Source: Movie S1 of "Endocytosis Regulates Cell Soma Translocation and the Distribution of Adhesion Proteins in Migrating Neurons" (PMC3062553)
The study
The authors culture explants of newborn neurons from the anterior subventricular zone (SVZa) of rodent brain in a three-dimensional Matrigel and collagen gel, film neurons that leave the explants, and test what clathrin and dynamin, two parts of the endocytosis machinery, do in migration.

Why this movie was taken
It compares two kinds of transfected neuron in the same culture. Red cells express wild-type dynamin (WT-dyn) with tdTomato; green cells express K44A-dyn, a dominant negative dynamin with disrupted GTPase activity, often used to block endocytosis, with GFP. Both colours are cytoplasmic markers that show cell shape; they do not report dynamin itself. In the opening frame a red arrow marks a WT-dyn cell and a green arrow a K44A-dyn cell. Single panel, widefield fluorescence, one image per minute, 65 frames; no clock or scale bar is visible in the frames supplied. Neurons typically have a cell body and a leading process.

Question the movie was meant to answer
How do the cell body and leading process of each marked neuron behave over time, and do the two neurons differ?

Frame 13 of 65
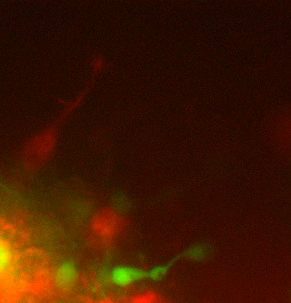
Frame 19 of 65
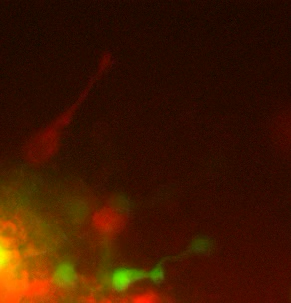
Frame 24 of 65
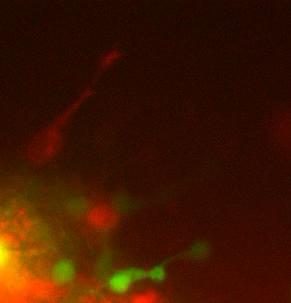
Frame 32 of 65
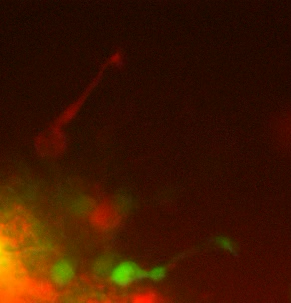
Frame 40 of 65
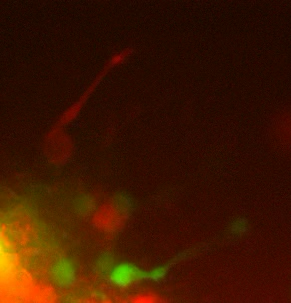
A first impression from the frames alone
The swelling the soma later enters forms about where a side branch had been absorbed. Side branches appear progressively closer to the soma (mid-shaft in frame 13, near the soma in frames 15-17). A bulge replaces the last one at frame 19. It flattens, but the lasting swelling of frames 28-50 sits within a fraction of a soma diameter of that former branch base, and the soma ends its first jump there. Branch points are known to be able to hold local actin, adhesions and microtubule ends. My inference is that a pruned branch leaves a local site that seeds the swelling, so branch position might predict the nucleus's next stop. One event in one cell could be coincidence, and the second jump shows no comparable branch beforehand.

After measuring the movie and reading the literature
Swelling forms near an absorbed side branch
In one migrating neuron, a short-lived side branch was absorbed at nearly the spot where the swelling before the next jump later formed, but swellings normally form just ahead of the cell body and other cells make them without a visible branch, so this may be coincidence.

The decisive tests cannot be run here. There is one branch-then-swelling event in one untreated cell, with no label for adhesions, actin or centrosome, and no case where "at the old branch" and "just ahead of the soma" name different places. What follows is a described coincidence.

A newborn neuron in gel moves in jumps: its leading process swells ahead of the soma, then the nucleus moves in. The first reader saw a side branch absorbed where that swelling later formed.

The coincidence is real. I registered the movie and straightened the WT-dyn neuron along a fixed axis. A side branch appears in frames 13-15 at 7-9 times noise and is seen by eye until frame 18. As it vanishes a bulge sits at 54-56 px. The bulge loses its separate peak at frames 22-24, returns at 55-58 px in frames 25-28 and reaches 60-63 px by frame 50. On a soma about 30 px wide that is a small offset, but drift uncertainty is up to 3 px.

Several results go against the reading. The frame 13 spur points to the opposite side from the later branch, so one branch sliding back is not shown. The soma front stayed near 45 px, so distance from the soma predicts the swelling equally well. The bright swelling was carried on to 84-90 px, so the soma does not simply stop at the site. In 3 of 4 other movies (S5 before drug, S2 and S4 after washout) a swelling forms with no visible preceding branch, and 0 of 4 repeat the event. S3 has lateral bumps and cannot be scored. These movies are unlabelled and compressed, so a thin branch could escape. My attempt to measure a null distance there failed; odds of about 13% for a chance match on a uniform shaft are rough arithmetic.

Two rivals survive. Bump and branch coexist in frames 14-18, so an early dilation may have thrown out the branch. And the second swelling ended at 134-135 px, within the 127-136 px held by a stalled, forked growth cone from frame 23. That hints that old anchoring sites matter, but the swelling began nearer the soma and the movie ends on arrival.

The paper reports the dilation, and that its position becomes the next cell rear (Figures 3 and 4). Neither its passages nor Figures 1-5 and 8 tie it to a branch. Interneuron work measures branches and swellings separately; proximal protrusions in olfactory neuroblasts are linked to stopping migration. Verdict: a true coincidence in one cell, most likely ordinary dilation placement; seeding is untested.

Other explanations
(1) A pruned branch leaves a persistent site that seeds the swelling: about 8%, 1 of 1 event. For: coincidence within 1-4 px at onset; bulge continuous f15-21. Against: gap f22-24, forward drift, confounded with soma distance, 3 of 4 other cells swell without a visible branch.
(2) Common cause: an early dilation throws out the branch and later matures, so the branch is a symptom: about 10%. For: bump and branch coexist at f14-18; S3 shows lateral bumps on a swelling proximal process, though these are not branches. Against: the f14-16 bump is inflated by the branch itself.
(3) Artefact of focus, drift or compression: about 2%. The branch is seen in consecutive frames at 7-9 times noise. Focus does affect f16, where the stalk is faint, and drift uncertainty (up to 3 px) is comparable with the 1-4 px match, so only 'within a fraction of a soma' is secure.

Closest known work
Nearest: PMC3062553 (source, opened): same cell; dilation ahead of the soma and its position becoming the next cell rear; no branch link. PMC7642122 (opened in passages): MGE interneurons, soma-to-swelling distance, interstitial side branches (1.18 per hour in controls, scored only if lasting at least 10 min) and nucleokinesis measured separately; the passages read do not register swellings to branch bases, and the branch here lasts about 5 min. PMC7838331 (review, opened in passages): citing Sawada 2018 (not opened), filopodium-like lateral protrusions on the proximal leading process of olfactory bulb neuroblasts, linked to ENDING migration - same lineage and place, opposite outcome. PMC5532600 (review, opened in passages) and PMC11790904 (opened in passages): nothing found on branch position. Left as new: only the spatial coincidence of one absorbed branch and one swelling.

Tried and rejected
Global drift or frozen frames as the cause (rejected). One branch sliding back continuously (not shown). Spurs at f24 and f48-50 as seeds (below the off-shaft detector threshold). The second jump as a clear repeat (rejected: swelling starts proximal, movie ends on arrival). S3 as a negative case (not scorable, bumps on the process). Automated width profiles for a null distance distribution in DIC movies failed on segmentation halos and are not used, so no measured null exists.

